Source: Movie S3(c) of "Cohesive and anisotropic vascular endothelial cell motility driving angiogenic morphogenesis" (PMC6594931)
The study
The authors culture pieces of mouse (C57/B6) aorta in collagen gel with VEGF. Endothelial cells form a sheet around the explant, and branches sprout from it. The authors film and track individual cells and compare the data with a mathematical model.

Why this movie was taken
It is one of three movies, S3(a)-(c), showing different parts of isolated branches. On day four or five, the explant and cell sheet were cut away with a scalpel, and fresh collagen gel and medium were added. Nuclei are labelled with the live dye SYTO-16 (shown in grey), used here to label endothelial nuclei selectively. The yellow line marks the original boundary between the removed sheet and the branches; which side the sheet lay on is not labelled. Single panel, confocal, 10x objective. The legend says 4-6 hours after excision; the methods give one image every three or five minutes, but the exact interval for this movie is not stated. No clock or scale bar is visible.

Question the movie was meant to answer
How do endothelial cells and branches behave after the sheet at their base has been removed?

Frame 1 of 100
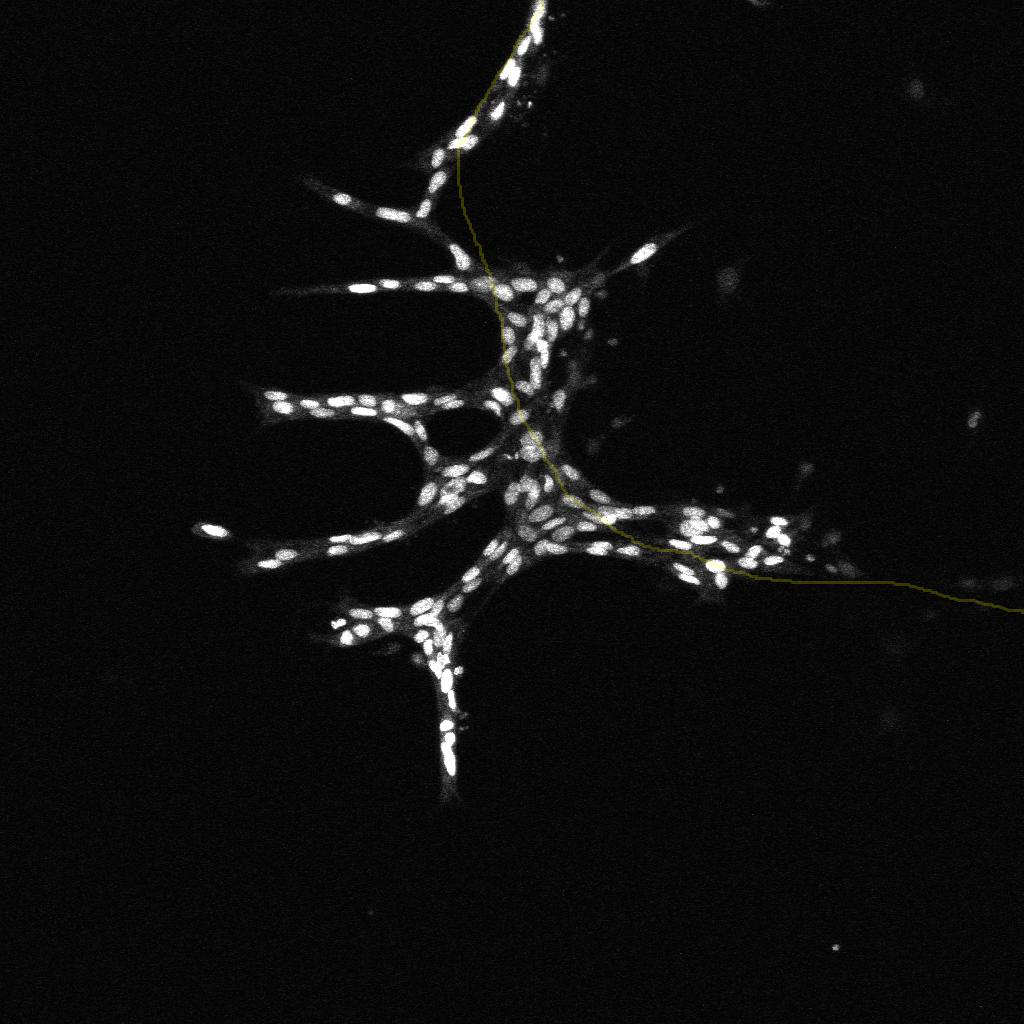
Endothelial cells from the mouse aorta have built a small branched network here, now cut off from the explant and the cell sheet that fed it. In this assay, VEGF drives the cells to migrate through collagen while staying joined through junctions such as VE-cadherin. Branches lengthen as tip cells pull on and degrade matrix while cells behind move up, swap places and sometimes divide. The sheet would normally be a reservoir of cells, so its removal tests whether branches need supply or push from behind, or whether their own cells can keep moving, and in which direction.

SYTO-16 shows nuclei strung one or two abreast along slender branches, elongated along the branch axis as expected of cells confined and polarised in a cord. Nuclei are rounder and more crowded where branches meet near the line, and one small loop already joins two neighbours. Most branches project to one side, so the sheet probably lay on the other. Yet cells already occupy that side, including a spindle-shaped cell that trails a dim strand to the hub and points a thin process outward. Since hours have passed since cutting, these cells may have moved into the cleared region, but one frame cannot show that. Faint small bodies there may be debris or out-of-focus cells.

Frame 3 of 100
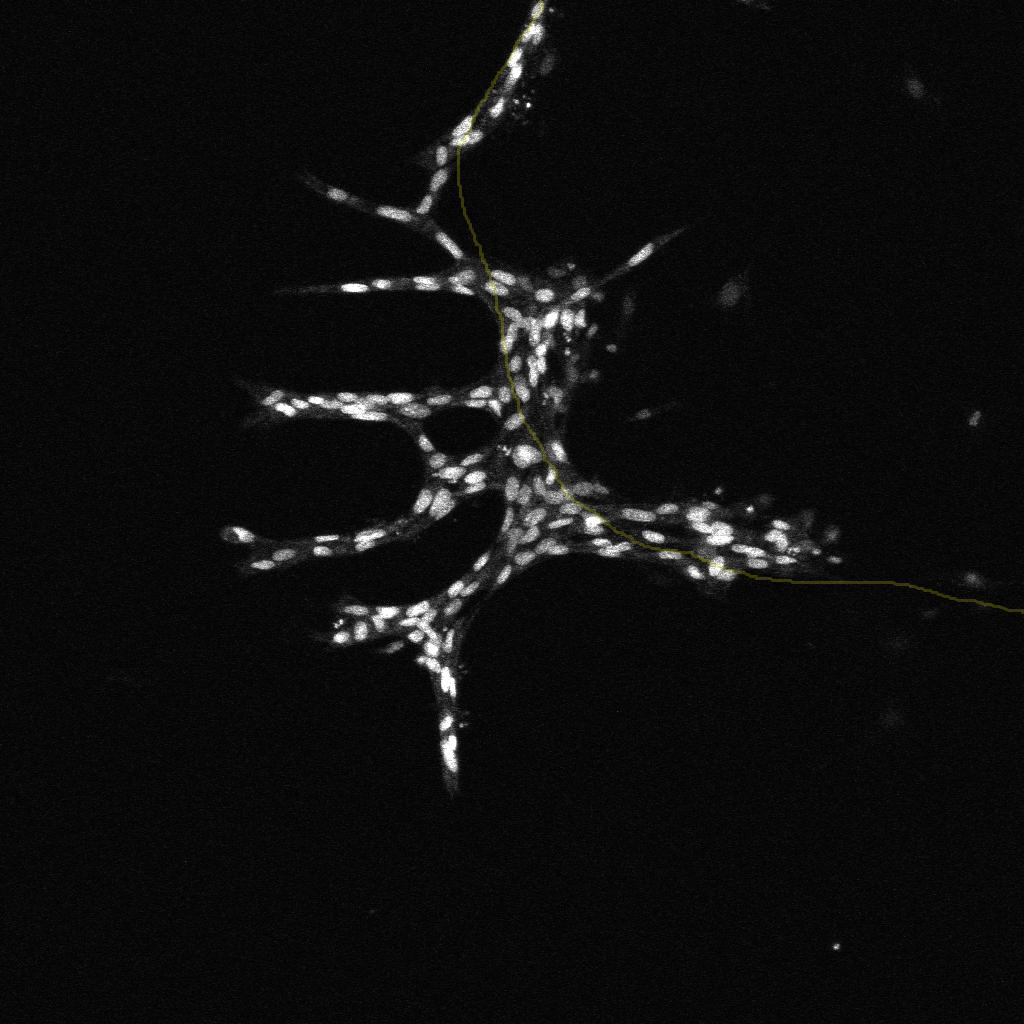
The endothelial cells are still moving after losing the sheet, and they do not all move the same way. In the crowded hub near the line, nuclei change neighbours while the branches keep their overall shape, so cells are moving within a fairly stable cord. The leading nuclei of the two slender upper branches shift slightly outward, as expected if tip cells keep pulling on collagen. By contrast, the nucleus lying just ahead of a lower branch moves back toward it over successive frames, becoming rounder with a dark centre. That cell is probably retracting or reversing; one reversal says nothing yet about the branch as a whole.

On the presumed sheet side, a faint spindle-shaped cell moves away from the network, the first direct sign of motion into cleared gel, though its identity is uncertain. The brighter spindle cell, still tethered to the hub, hardly advances.

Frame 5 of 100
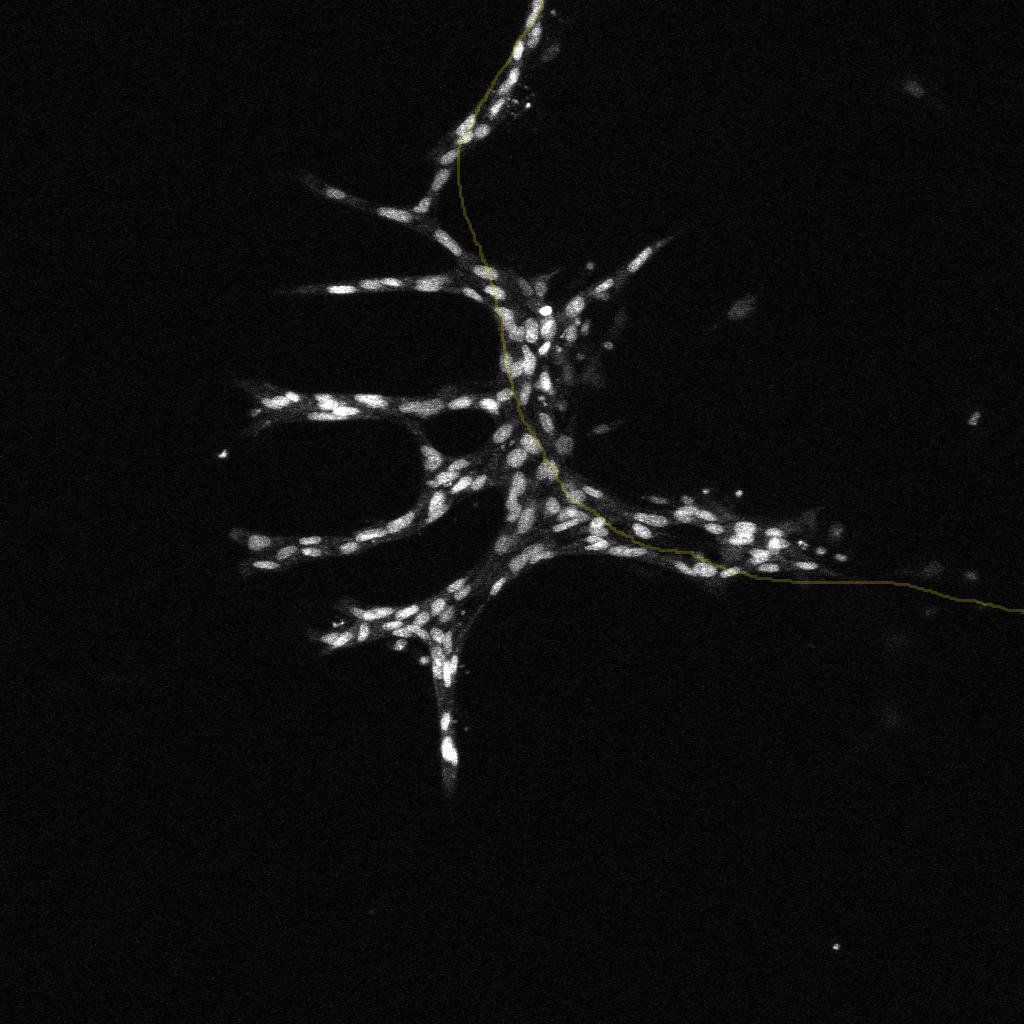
Cells are feeding into the small branch that points toward the presumed sheet side, so it is starting to look like a sprout led by one cell. More nuclei now line up in the strand behind its leader, although the leader's thin process has shortened slightly. Recruitment from the hub, rather than pulling by the leader alone, would explain this. In the thick arm on the same side, many nuclei shift outward and a gap opens between two cell files, so cells there are spreading and rearranging.

The faint spindle cell now lies closer to the hub, if it is the same cell, so it is weak evidence for lasting outward migration. The reversing leader of the lower branch continues to merge with the cells behind it, while the leading nucleus of the second upper branch still edges outward.

The first cell losses also appear. At the tip of the branch above the small loop, a compact bright body comes off the cord and shrinks in the gel, probably a dying cell being shed. One hub nucleus has become small and very bright, suggesting condensed chromatin from death or mitosis; these frames cannot distinguish them.

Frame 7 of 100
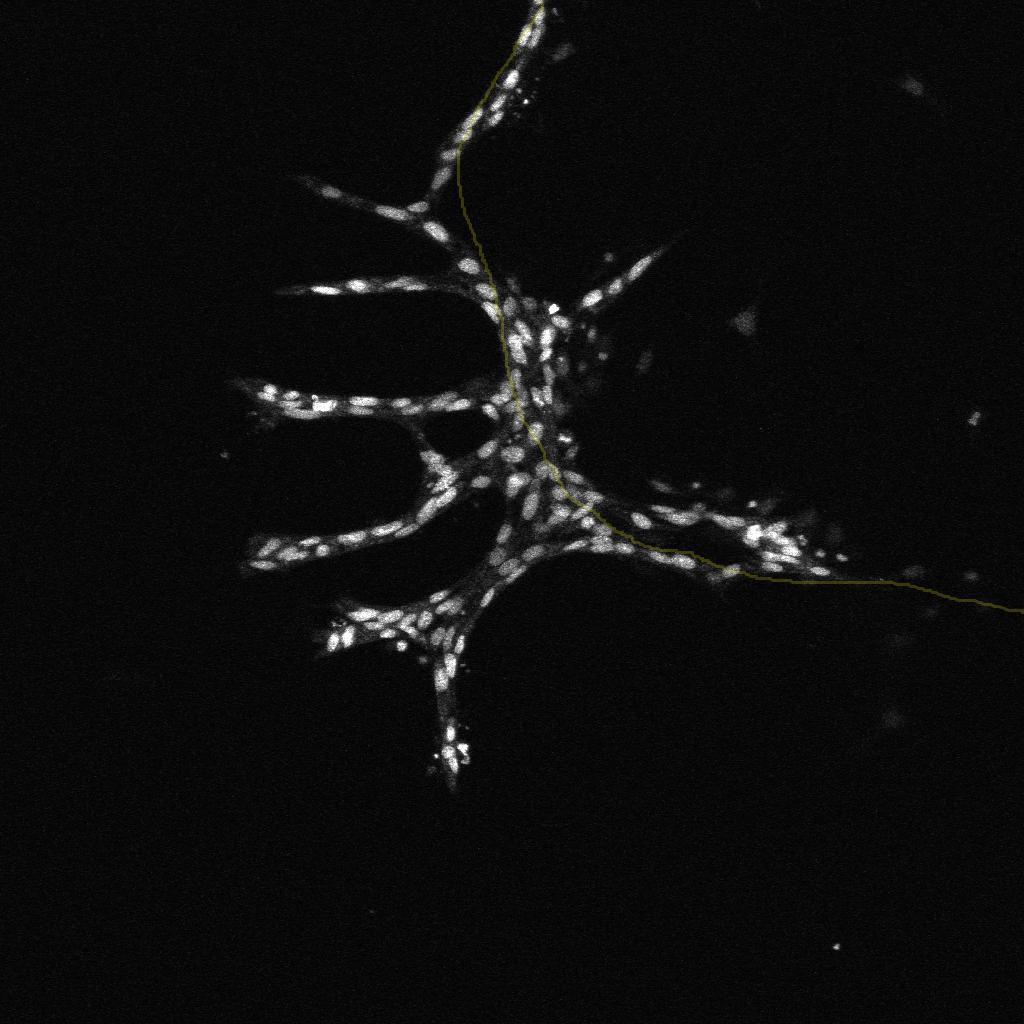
Cells keep migrating outward without the sheet, and the bases of some branches are thinning as a result. In the second upper branch, the leading nucleus advances and those behind it follow, leaving a stretch near the hub with few nuclei. Cells also move from the hub edge toward the fork of the first upper branch. Here outward movement is probably driven by the cells' own motility, with replacement from the hub lagging.

The sprout on the presumed sheet side shows a similar imbalance. Its rear nuclei move outward while the leader hardly advances, so the file is compressed and a nucleus-free gap opens at its base. Recruitment from the hub, which I inferred earlier, is therefore not continuous.

At the tip of the downward branch, elongated nuclei give way to several small, bright bodies, some beside the cord. This scatter favours apoptotic fragmentation over a single division, though SYTO-16 alone cannot prove it. The bright hub nucleus stays compact without visibly dividing, so it remains unresolved.

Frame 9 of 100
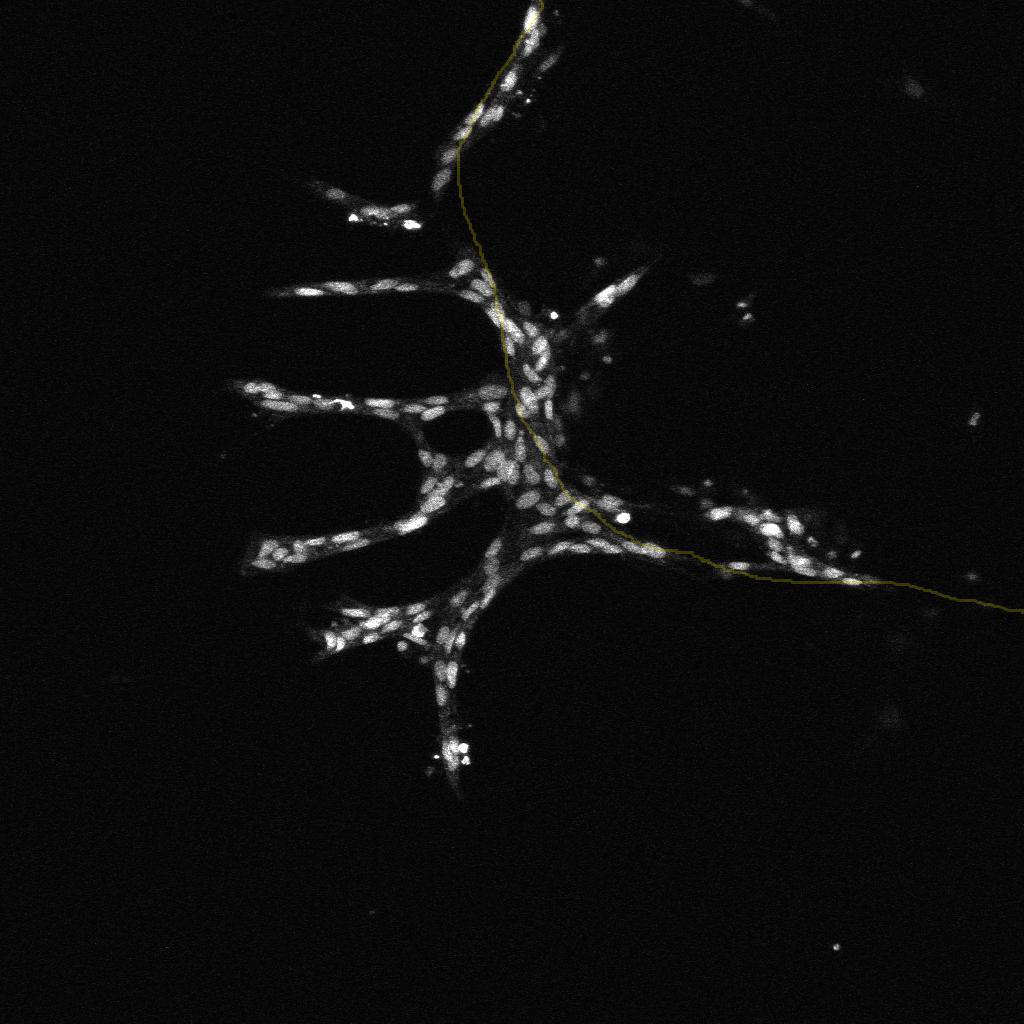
The thinning cords are now failing: the first upper branch has separated from the network. The link between hub and fork gives way within one frame. The nucleus that spanned it has probably snapped back against the fork cells, where a very bright, compact nucleus now sits; one other nucleus stays at the hub edge, and almost no signal remains between them. By now the detached file has also parted from the upper cord. Abrupt recoil would fit a cord under tension from opposing migration. A second very bright, compact body lies beside the file, so cell death may have weakened the link as well; nuclear dye does not show junctions.

The thick arm's cells keep moving outward, emptying both files near the hub, where one nucleus has turned round and intensely bright. Movement still outpaces replacement. The sheet-side sprout instead draws back at its tip, so its advance has stalled.

A faint cell in the cleared gel condenses into a bar, then becomes two small parallel bodies, probably dividing, although fragmentation remains possible. The older bright hub nucleus stays compact and undivided while neighbours move away, which now favours death.

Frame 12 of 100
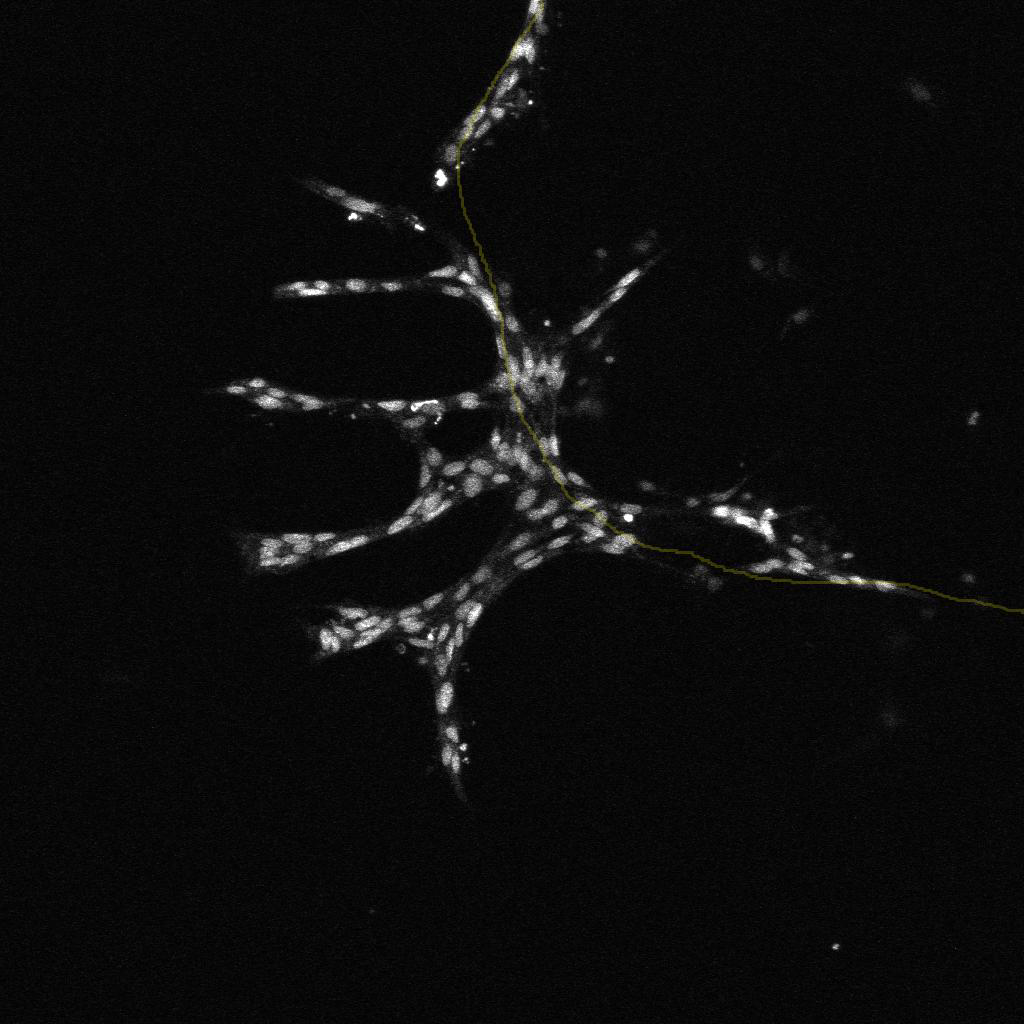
The cells of the hub are now sorting into two groups. Neighbours that were mixed along the line move in opposite directions, some toward the upper branches and some toward the lower ones, leaving a nucleus-poor waist spanned by thin strands. These strands are probably stretched cell bodies still joined by junctions. Cells at the base of the thick arm likewise draw back into the hub while the arm's own cells keep outward, widening that gap. Opposing migration within the network, rather than simple loss of supply, fits both changes.

The sheet-side sprout stretches into a single file of slim nuclei, and its tip process reaches farther again, so its stall was temporary. A faint band now grows from the hub edge across the gap to the detached upper file, probably a cell process exploring the old path.

At the severed end of the upper cord, the last nucleus becomes bright and lobed, probably dying. The downward tip keeps intact nuclei despite its fragments. In the cleared gel, the paired bodies move apart and dim, which favours division.

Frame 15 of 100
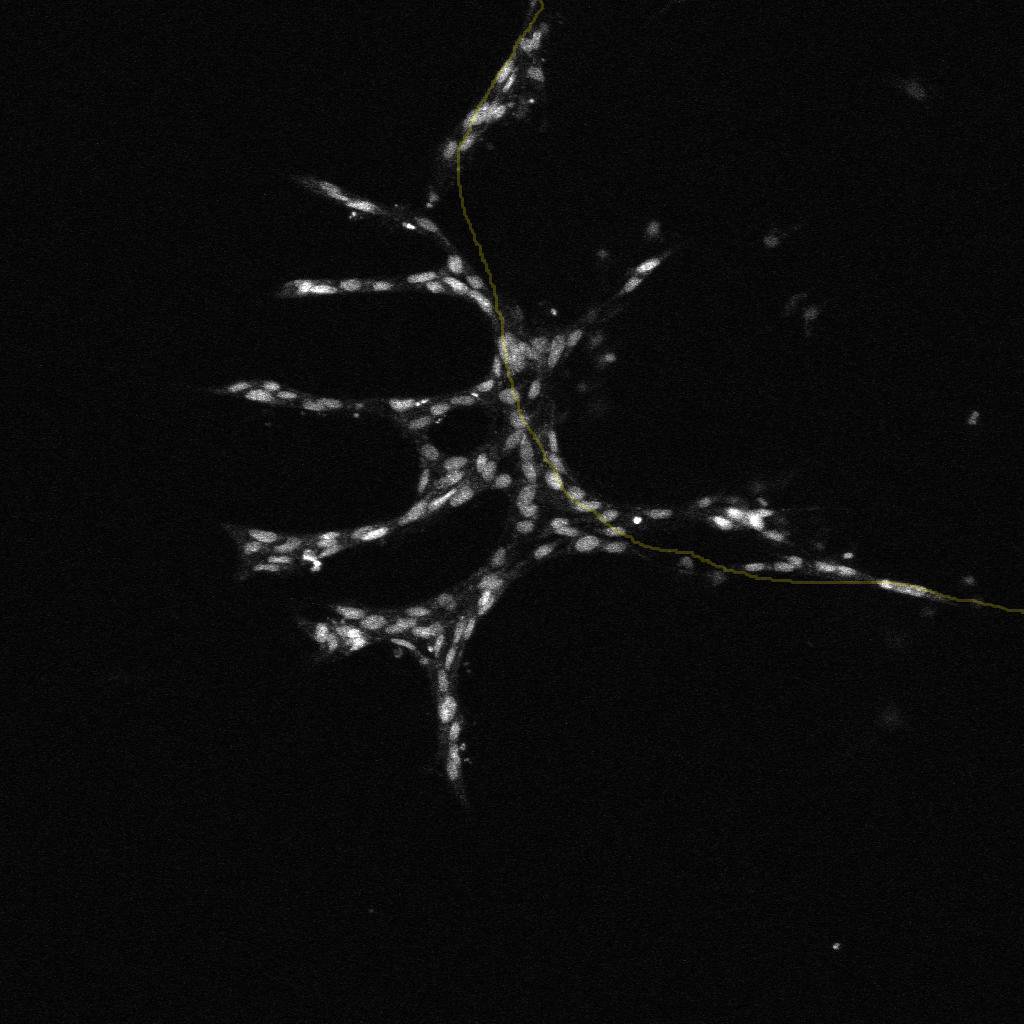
The network is repairing links that had failed, using its own cells. A cell leaves the hub edge beside the root of the second upper branch and moves out along the faint band until its nucleus lies beside the detached file, with another nucleus following, so file and hub are joined again by a nucleated bridge. The band that came first was probably a process from the hub side that guided them. Nuclei also enter the waist of the hub and line up in files along it, so the sorting I described was temporary, not a lasting split.

Redistribution creates new shortages, however. The lower branches' shared base loses most of its double file as its cells move away, leaving widely spaced nuclei. In the sheet-side sprout the leading pair advances, stretching its base into a thin strand, while hub cells turn and line up behind it, perhaps as followers.

The lobed nucleus at the upper cord's end breaks into small, dim pieces, which strengthens the case for apoptosis. A bright, irregular body appears abruptly in a lower branch, probably another dying cell.

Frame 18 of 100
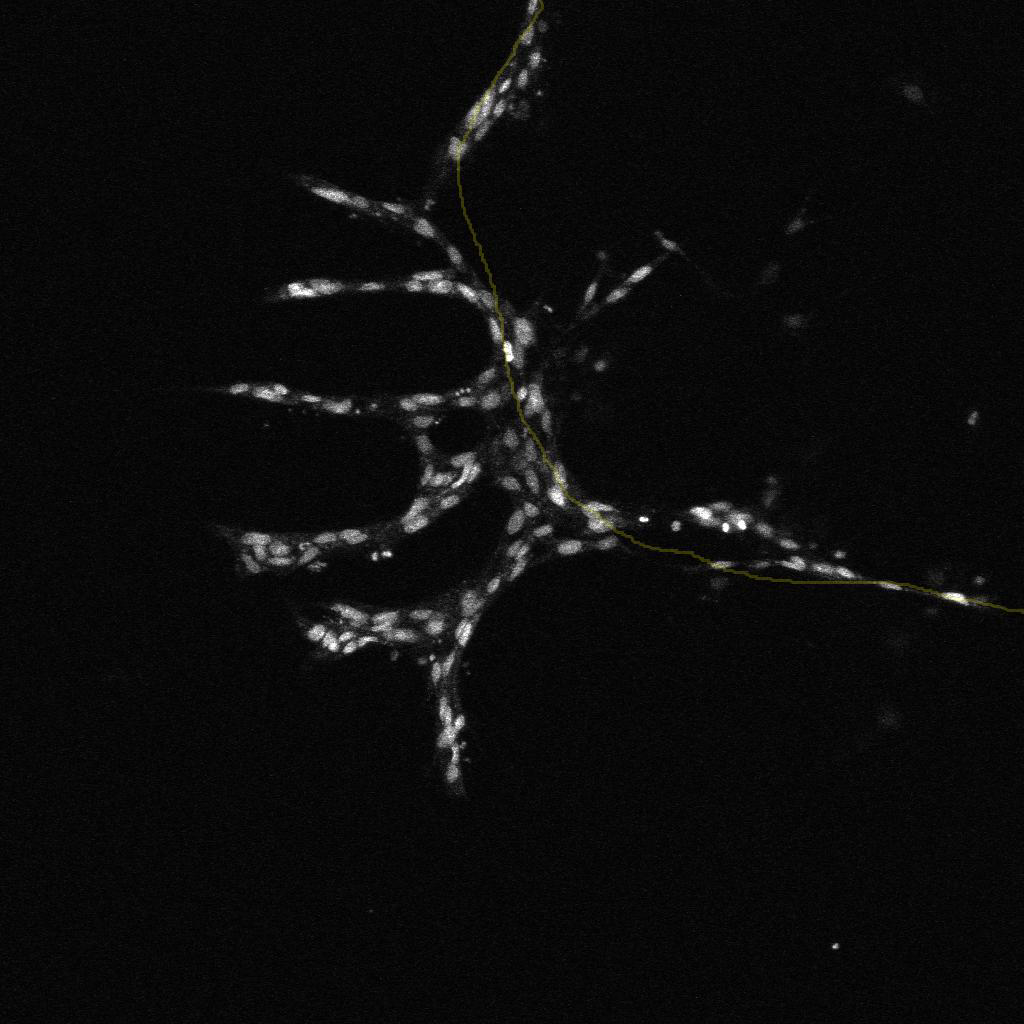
The network is shedding dying cells while the survivors keep migrating. In a lower branch, one elongated nucleus turns patchy, breaks into ring-like pieces and ends as small bright bodies outside the cord, while its neighbours remain in line. This looks like apoptosis followed by extrusion, with the neighbours probably keeping the cord sealed.

On the presumed sheet side, only one hub cell follows the sprout's leading pair, and it veers into a side path. The others I called possible followers turn back into the hub, leaving the sprout's base without nuclei. A faint cell from the gel reaches the sprout tip, and a long thin process now extends beyond it, so the two may have touched.

In the thick arm's lower file, the leading nucleus advances while the rearmost moves back toward the hub, so the cells share no single direction. In its upper file, one bright body becomes two, and a double bright body appears in the hub; either could be mitosis or death.

